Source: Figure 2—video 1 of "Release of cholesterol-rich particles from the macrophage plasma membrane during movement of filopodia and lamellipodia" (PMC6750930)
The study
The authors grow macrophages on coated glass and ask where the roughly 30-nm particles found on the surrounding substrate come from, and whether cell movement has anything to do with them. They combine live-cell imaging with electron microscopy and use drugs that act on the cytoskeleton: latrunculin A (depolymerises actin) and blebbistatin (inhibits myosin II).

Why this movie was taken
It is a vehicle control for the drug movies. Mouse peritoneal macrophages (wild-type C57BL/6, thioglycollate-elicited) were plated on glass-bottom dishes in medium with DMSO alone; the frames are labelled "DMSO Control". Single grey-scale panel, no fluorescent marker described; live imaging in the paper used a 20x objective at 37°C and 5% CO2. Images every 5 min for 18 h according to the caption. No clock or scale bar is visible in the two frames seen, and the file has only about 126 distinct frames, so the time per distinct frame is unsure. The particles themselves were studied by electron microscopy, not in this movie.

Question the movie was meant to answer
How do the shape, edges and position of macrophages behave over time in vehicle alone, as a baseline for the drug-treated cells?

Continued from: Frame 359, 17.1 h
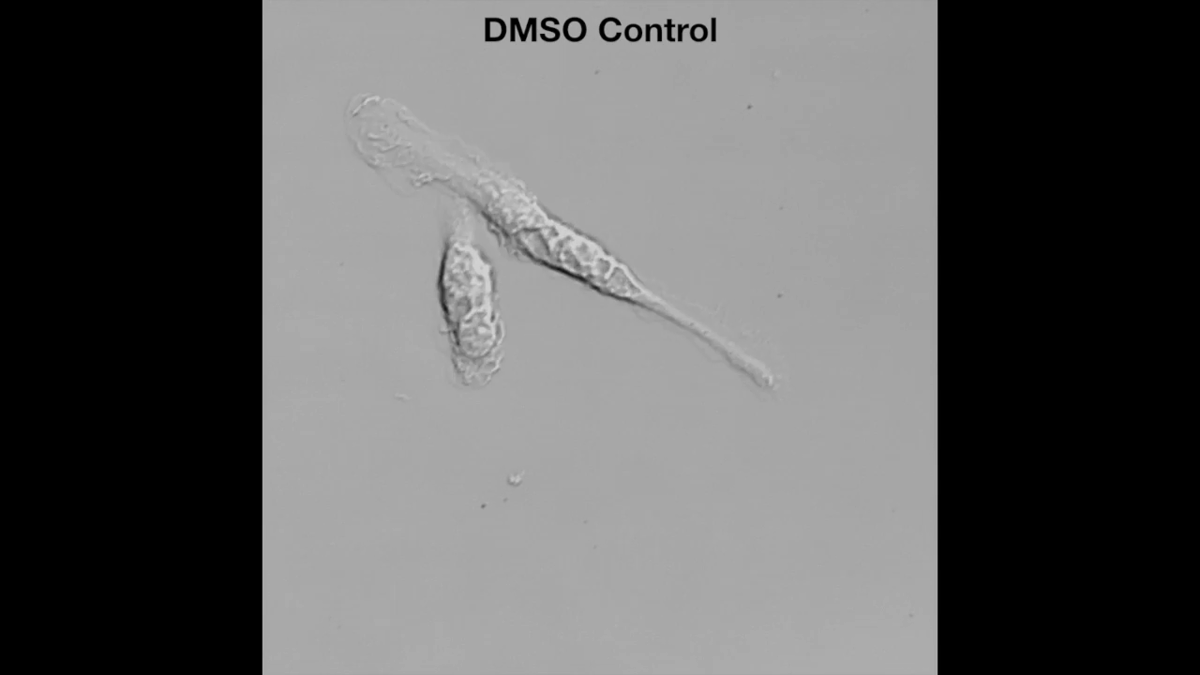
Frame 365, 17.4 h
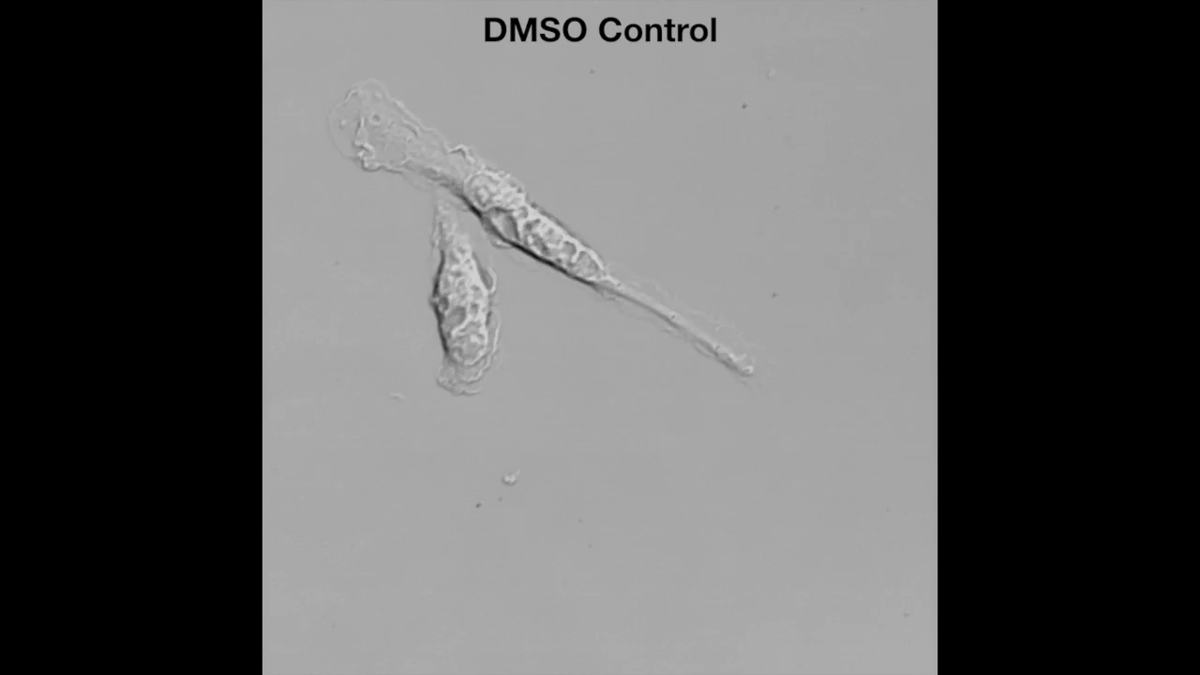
The larger macrophage continues toward the arm, with its body outpacing both ends. The organelle-rich body moves steadily, its compartments keeping their order, while the rear tip slips forward mainly after 17.3 h. Probably myosin II tension through the front adhesions is now overcoming some rear grip. A thin strand and faint margin remain at the rear, so release is still incomplete.

The lamella's inner folds give way to a sharp raised rim by 17.3 h; by 17.4 h a rim lies farther back, with a faint, flat sheet beyond it. Probably the ruffle swept rearward on actin flow as new actin assembly pushed a fresh edge ahead. A small ring inside the lamella may be a macropinosome, but its formation was not seen.

The smaller macrophage stretches both ways: granular contents extend into its near-pole cone as its far pole exchanges a pointed ruffle for a layered fringe. The weak bias away from its neighbour I noted earlier therefore did not last.

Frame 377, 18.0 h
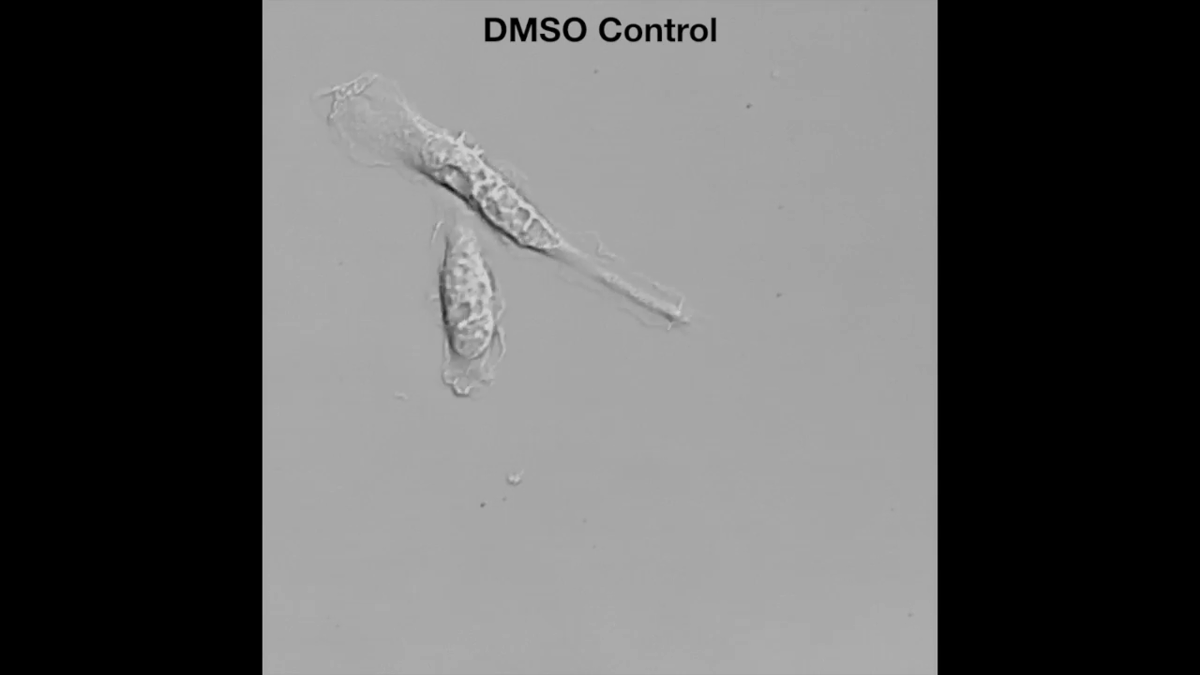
The larger macrophage finally shortens as it travels toward the arm, because its rear now slides forward farther than its front advances. The rear tip's retreat quickens toward 18.0 h, vacating a clear stretch of glass, and the organelle-rich body moves steadily with its compartments in order. Probably myosin II tension is overcoming the rear adhesions while the front holds. Fine streaks trail behind the tip at 17.6 to 17.7 h and fade by 18.0 h, probably retraction fibres. The rear strand still carries faint margins and small raised folds, so this end may be protruding or keeping a thin sheet. Any 30-nm particles left behind remain unresolvable.

At the front, ruffles rebuild at the edge by 17.6 h, then fade from the neighbour-facing flank, leaving a faint sheet with folds at the opposite corner. The small ring moves toward the body by 17.6 h before being lost, favouring a macropinosome carried inward.

The smaller macrophage draws in its near-pole cone and keeps remodelling its far-pole fringe, but stays put. In vehicle, then, both cells ruffle vigorously, yet migration differs greatly between them.

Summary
Macrophages move when actin assembly pushes thin sheets forward, adhesions hold them, and contraction, probably by myosin II, pulls the body up and frees the rear. Here the larger macrophage begins stretched between two adherent, ruffling ends. Until about 11 h these compete: the body swings away from its neighbour (by 2.9 h), toward it (3.2 to 4.9 h), away by 6.5 h and farther from 9.7 to 10.7 h, and ends little displaced. From about 11.2 h the balance shifts. The cell withdraws its outermost rear sheet by 12.5 h, fans out a lamella by 13.3 h, and slides past its neighbour's near pole from 13.5 h, although the rear protrudes again on the way. Finally the rear slides forward faster than the front advances, so the cell shortens by 18.0 h while still trailing a strand.

The smaller macrophage starts rounded, elongates within about 5 h, and ruffles at both poles throughout, yet its body shifts by only about half its starting diameter. Vigorous edge activity therefore does not ensure migration.

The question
The movie answers this partly. In vehicle alone, both macrophages keep remodelling their edges and change shape within hours. The larger cell's body swings back and forth with little net gain through 11.8 h, then moves by roughly two-thirds of the cell's length by 18.0 h (compare 0.0, 11.8, 16.3 and 18.0 h). The smaller cell spreads (0.0 and 6.5 h) but hardly moves. Vehicle cells can thus protrude, retract, translocate and draw up a rear, which is a usable qualitative baseline: in companion movies, two latrunculin A cells stay rounded and in place, and a blebbistatin cell spreads a broad fringe without travelling. Two dissimilar cells cannot give a typical speed. The time scale is also uncertain, because the 126 distinct images would span about 10.4 h, not 18 h, at 5 min each. The movie shows nothing directly about actin, myosin II or the 30-nm particles.

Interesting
Ruffling comes and goes over a retained sheet. At 1.8, 6.2, 8.2 and 9.7 h, the larger cell's arm is a raised strand while faint margins persist, then ruffles again. Actin assembly may pause while adhesions hold. I am moderately confident; LifeAct and paxillin imaging with interference reflection would test it.

Persistent migration begins late. After hours of reversals, the larger cell moves in one overall direction as its outer rear sheet withdraws (11.2 to 12.5 h), before the arm fans out. Rear weakening may break the symmetry, as rear retraction does in *Dictyostelium* fleeing a repellent (PMC5863766), but the neighbour's influence or chance could explain it. My confidence is low. Many isolated cells could be tracked, or one end detached locally by laser or local myosin II activation.

Large outlined compartments are present in the larger cell from the first frame and travel with the body; another appears at 8.2 h, one image after curled folds rise at that spot. A similar one lasts for hours in the smaller cell. The new one may be a macropinosome, and the older ones could be swollen endolysosomes. I am fairly confident they are vacuoles, but not of their origin. Fluorescent dextran uptake and LAMP1 labelling would distinguish these.

